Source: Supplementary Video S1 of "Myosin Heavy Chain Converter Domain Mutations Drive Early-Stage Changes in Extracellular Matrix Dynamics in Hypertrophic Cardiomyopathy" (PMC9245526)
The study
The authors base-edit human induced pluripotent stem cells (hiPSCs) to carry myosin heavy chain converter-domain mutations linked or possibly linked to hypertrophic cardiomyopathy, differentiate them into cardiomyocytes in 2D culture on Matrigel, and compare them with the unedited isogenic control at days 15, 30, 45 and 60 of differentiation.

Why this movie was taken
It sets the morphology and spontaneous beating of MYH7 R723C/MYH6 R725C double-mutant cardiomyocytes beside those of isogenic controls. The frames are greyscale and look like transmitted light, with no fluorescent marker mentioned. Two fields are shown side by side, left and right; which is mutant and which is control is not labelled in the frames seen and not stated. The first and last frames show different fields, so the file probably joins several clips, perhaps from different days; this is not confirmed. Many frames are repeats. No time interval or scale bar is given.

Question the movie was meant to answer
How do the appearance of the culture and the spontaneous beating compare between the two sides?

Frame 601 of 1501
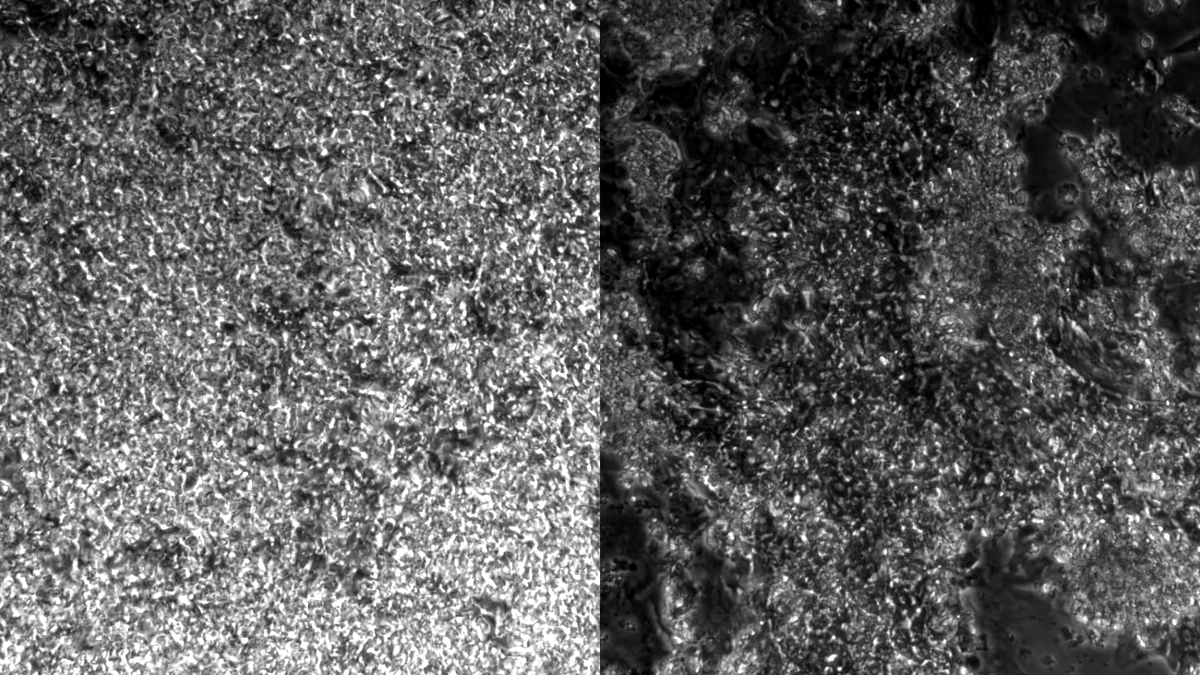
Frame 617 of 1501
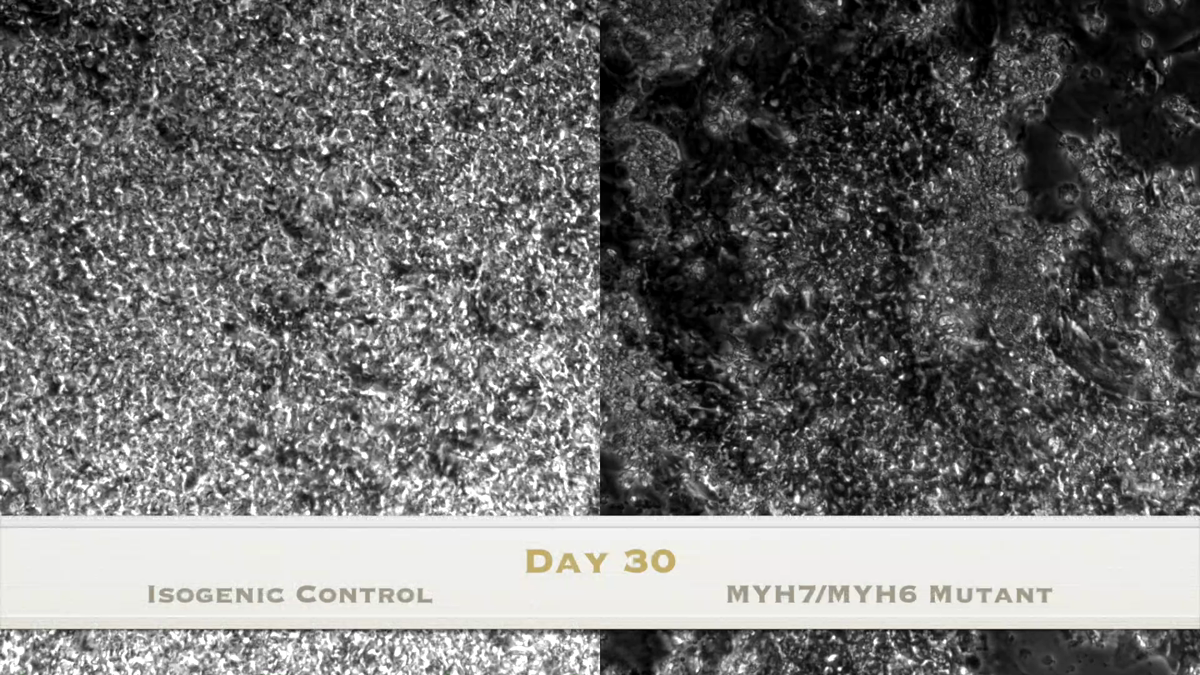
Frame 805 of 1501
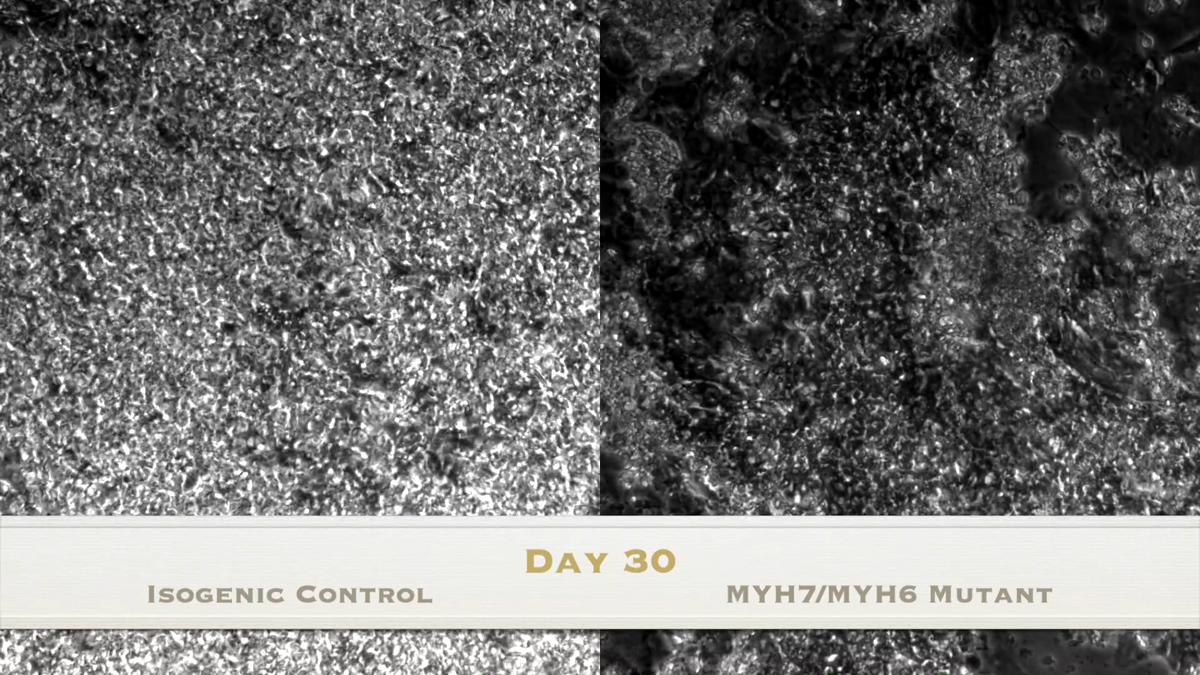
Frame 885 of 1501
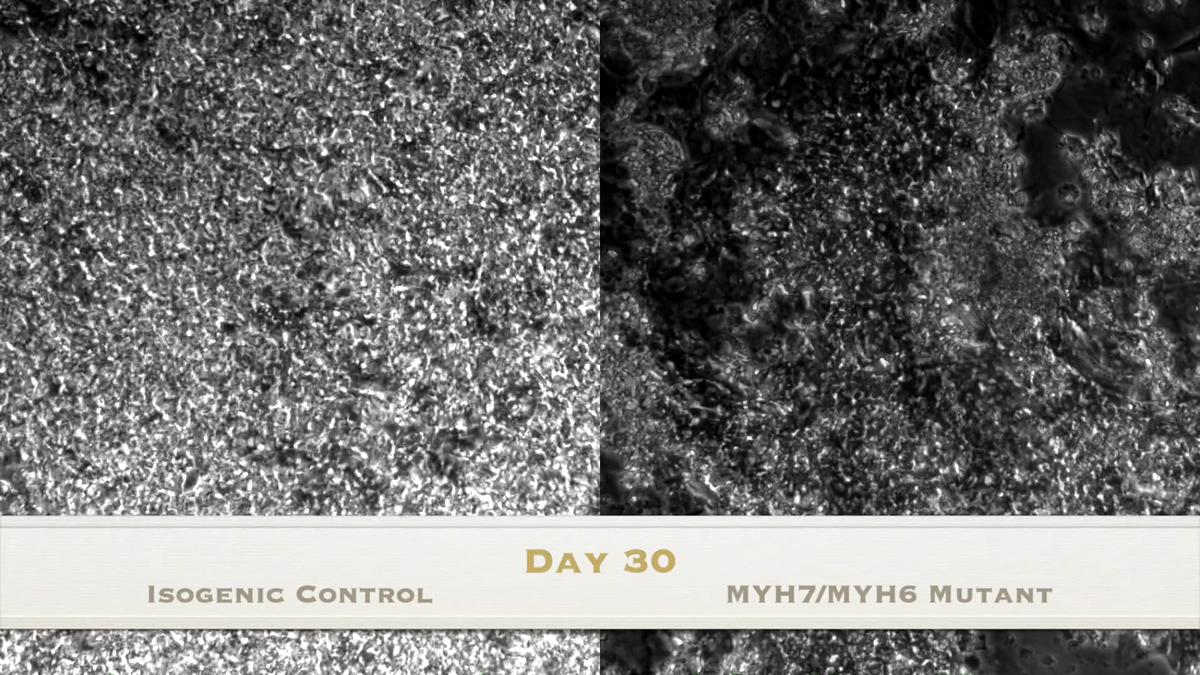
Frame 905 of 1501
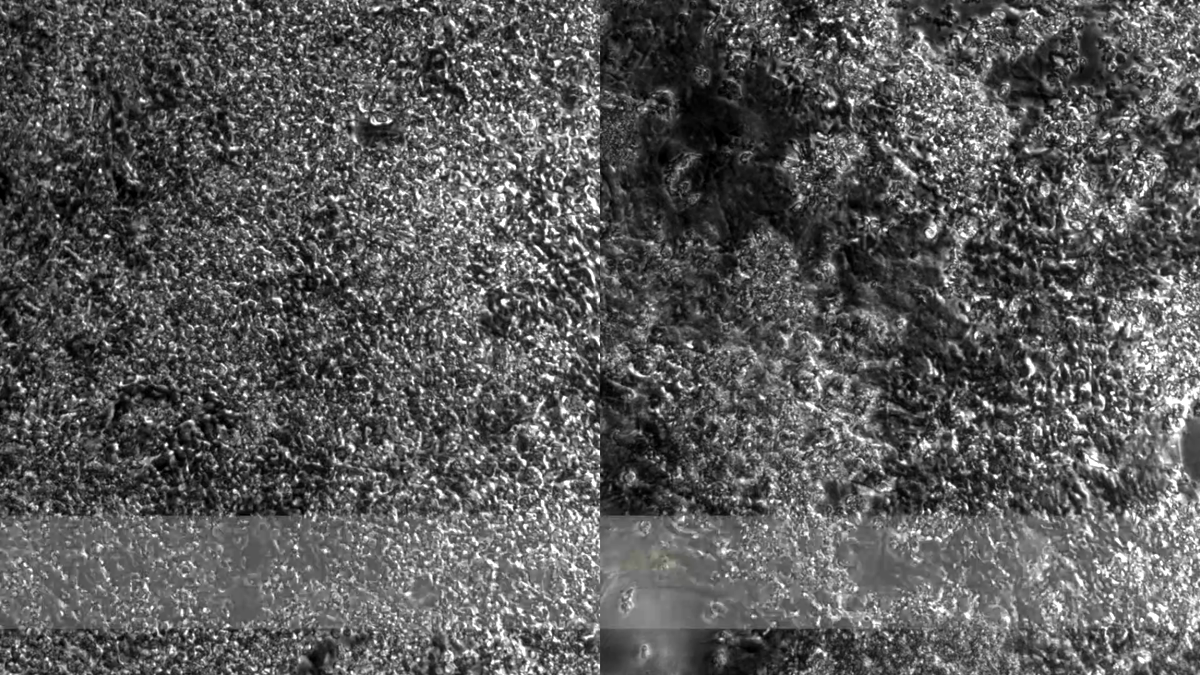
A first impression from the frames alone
Mutant layer is broken into thick tissue and thinly covered openings from day 30, after a continuous day 15 layer. Seen: the mutant is largely continuous at day 15. At days 30, 45 and 60 it is thick, uneven tissue with hollows, bridges and smooth patches, while the control stays closed. Established: cardiac sheets can compact or detach when tension exceeds adhesion. Inference: rising mutant beta-myosin, altered adhesion, progressive cell loss or non-muscle cells reorganising the sheet could each explain a change between days 15 and 30. The openings do not widen within any clip, so beating alone does not tear the sheet over one recording. The fields differ, so the same layer is not being followed, and this may be one batch.

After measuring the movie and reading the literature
Mutant heart-cell sheets show gaps after day 15
Heart-muscle cell sheets carrying two myosin mutations look nearly closed at day 15 but have gaps at days 30, 45 and 60 while unmutated sheets stay closed; the paper's own supplement already shows these fields and measures the loss.

What cannot be tested comes first: the movie holds one field per line and age, no stain and no intervention, so it shows a difference but not its cause, and nothing beyond this mutant line.

The difference is real. Openings appear in 3 of 3 mutant clips at days 30, 45 and 60 and in 0 of 3 control clips. Using texture relative to its surroundings, they cover 0.11% of the mutant field at day 15, then 6.88, 4.53 and 2.30%; control is at or below 0.03% at these ages. Absolute values change with settings, but the mutant is higher in 12 of 12 settings at each late age. Three points limit the claim. The day-15 mutant already has small corner openings and uneven texture. At day 8 the lines do not differ in the stated direction. Area falls with age here, unlike the paper's averages. Gaps mix smooth ground with isolated cells and flat elongated cells; thickness was not measured. Gaps do not widen within a clip, which excludes tearing during a recording but not over days.

The finding is already in the paper. Fig. S5B prints the same fields. Fig. S5C plots coverage, equal at day 15 and significantly lower in mutant wells at days 30, 45 and 60, about 94, 90 and 86%, as empty area in undisturbed wells. The text describes the decline after lactate purification and suggests altered adhesion.

On cause, glucose-free lactate selection falls between the day-15 and day-30 clips, at dates that differ between Methods and Fig. S5A; the first reader did not list it. I favour loss of mutant cells by poor survival or adhesion, at only 55%. Reduced adhesion transcripts and weaker pFAK, and poor survival of MYH7 E848G cells, support it. Against it, integrin beta-1-positive cells are more frequent in the mutant at days 30 and 45, adherent cell area is unchanged, and ADP:ATP is normal at day 30. Rising beta-myosin occurs in both lines. Non-muscle cells are few but not absent: Fig. 1F shows about 94-95% troponin-positive at day 30, below the 99% in the text.

Replication is thin: four images per condition, batch unstated, and the second clone in Fig. S3 was not scored for coverage. The nearest other paper opened is PMC10003263. Apart from the lack of widening within clips, nothing new is left; the result is sound, already reported and of low interest.

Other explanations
1. Lactate selection as the trigger, through starting density or cells killed rather than the mutation: about 20%. For: it falls between the clips (days 15-18 in Methods, days 20-24 in Fig. S5A). Against: control had the same step and stays closed; cTnT+ fraction does not differ at day 15. A mutant-specific sensitivity would merge with the leading explanation. Untested.
2. Tension tears or compacts the sheet: about 10%. For: clumps and strands across gaps; contraction genes up at day 15. Against: no widening in a clip, which covers only one recording; lower beat rate. Force not measured.
3. Rising mutant beta-myosin: MYH7:MYH6 rises from day 15 to 30 in both lines and differs significantly only at day 15. A trigger, not separable from 1 or 2.
4. Non-muscle cells reorganising the sheet: about 5%. Fig. 1F shows about 94-95% cTnT+ in both lines at day 30, although the text says more than 99%; so a few non-muscle cells remain. Flat cells in gaps are unidentified.
5. Field choice, batch, clone or line difference: about 10%. Fig. S5C has n = 4 images per condition, P < 0.005, but batches are not stated. Control 1 overexpresses CCND2 ('CCND2-CMs' label); the mutant's status was not established. Fig. S3 adds a second control, a second clone and a single mutant for size, nuclei and beat rate, but not for coverage.
6. Exposure or focus artefact: under 1%; relative texture in 12 of 12 settings and visible edges.

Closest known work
PMC9245526 (source; opened in passages, with supplement): same finding, fields, ages and a coverage plot. What is left as new: only that gaps do not widen within a clip, a minor negative.
PMC10003263 (opened in passages): MYH7 E848G cells survive less well in monolayers on stiff plastic, with apoptosis, p53-independent; different mutation and flow cytometry rather than images of gaps.
PMC12734156 (opened in passages): same MYH6/7 mutant, later cytoskeleton paper; restates the adhesion result; the passages found give no coverage measurement.
PMC11047953 (opened in passages): contraction-linked detachment of iPSC skeletal muscle, delayed by metalloproteinase inhibition; other tissue, no mutation.
PMC6234851 (searched for detachment and cell-death words): only reference-list hits.

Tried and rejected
Raw brightness as a gap measure: exposure differs between panels (day 15 mean 59 vs 94). Absolute texture cut-offs: miss day-60 gaps. A day 30-60 trend from the movie: one field per age. Widening during beating: looked for, not found. A simple integrin deficit and early energy stress as causes: weakened by checks. Literature searches gave only related cases.

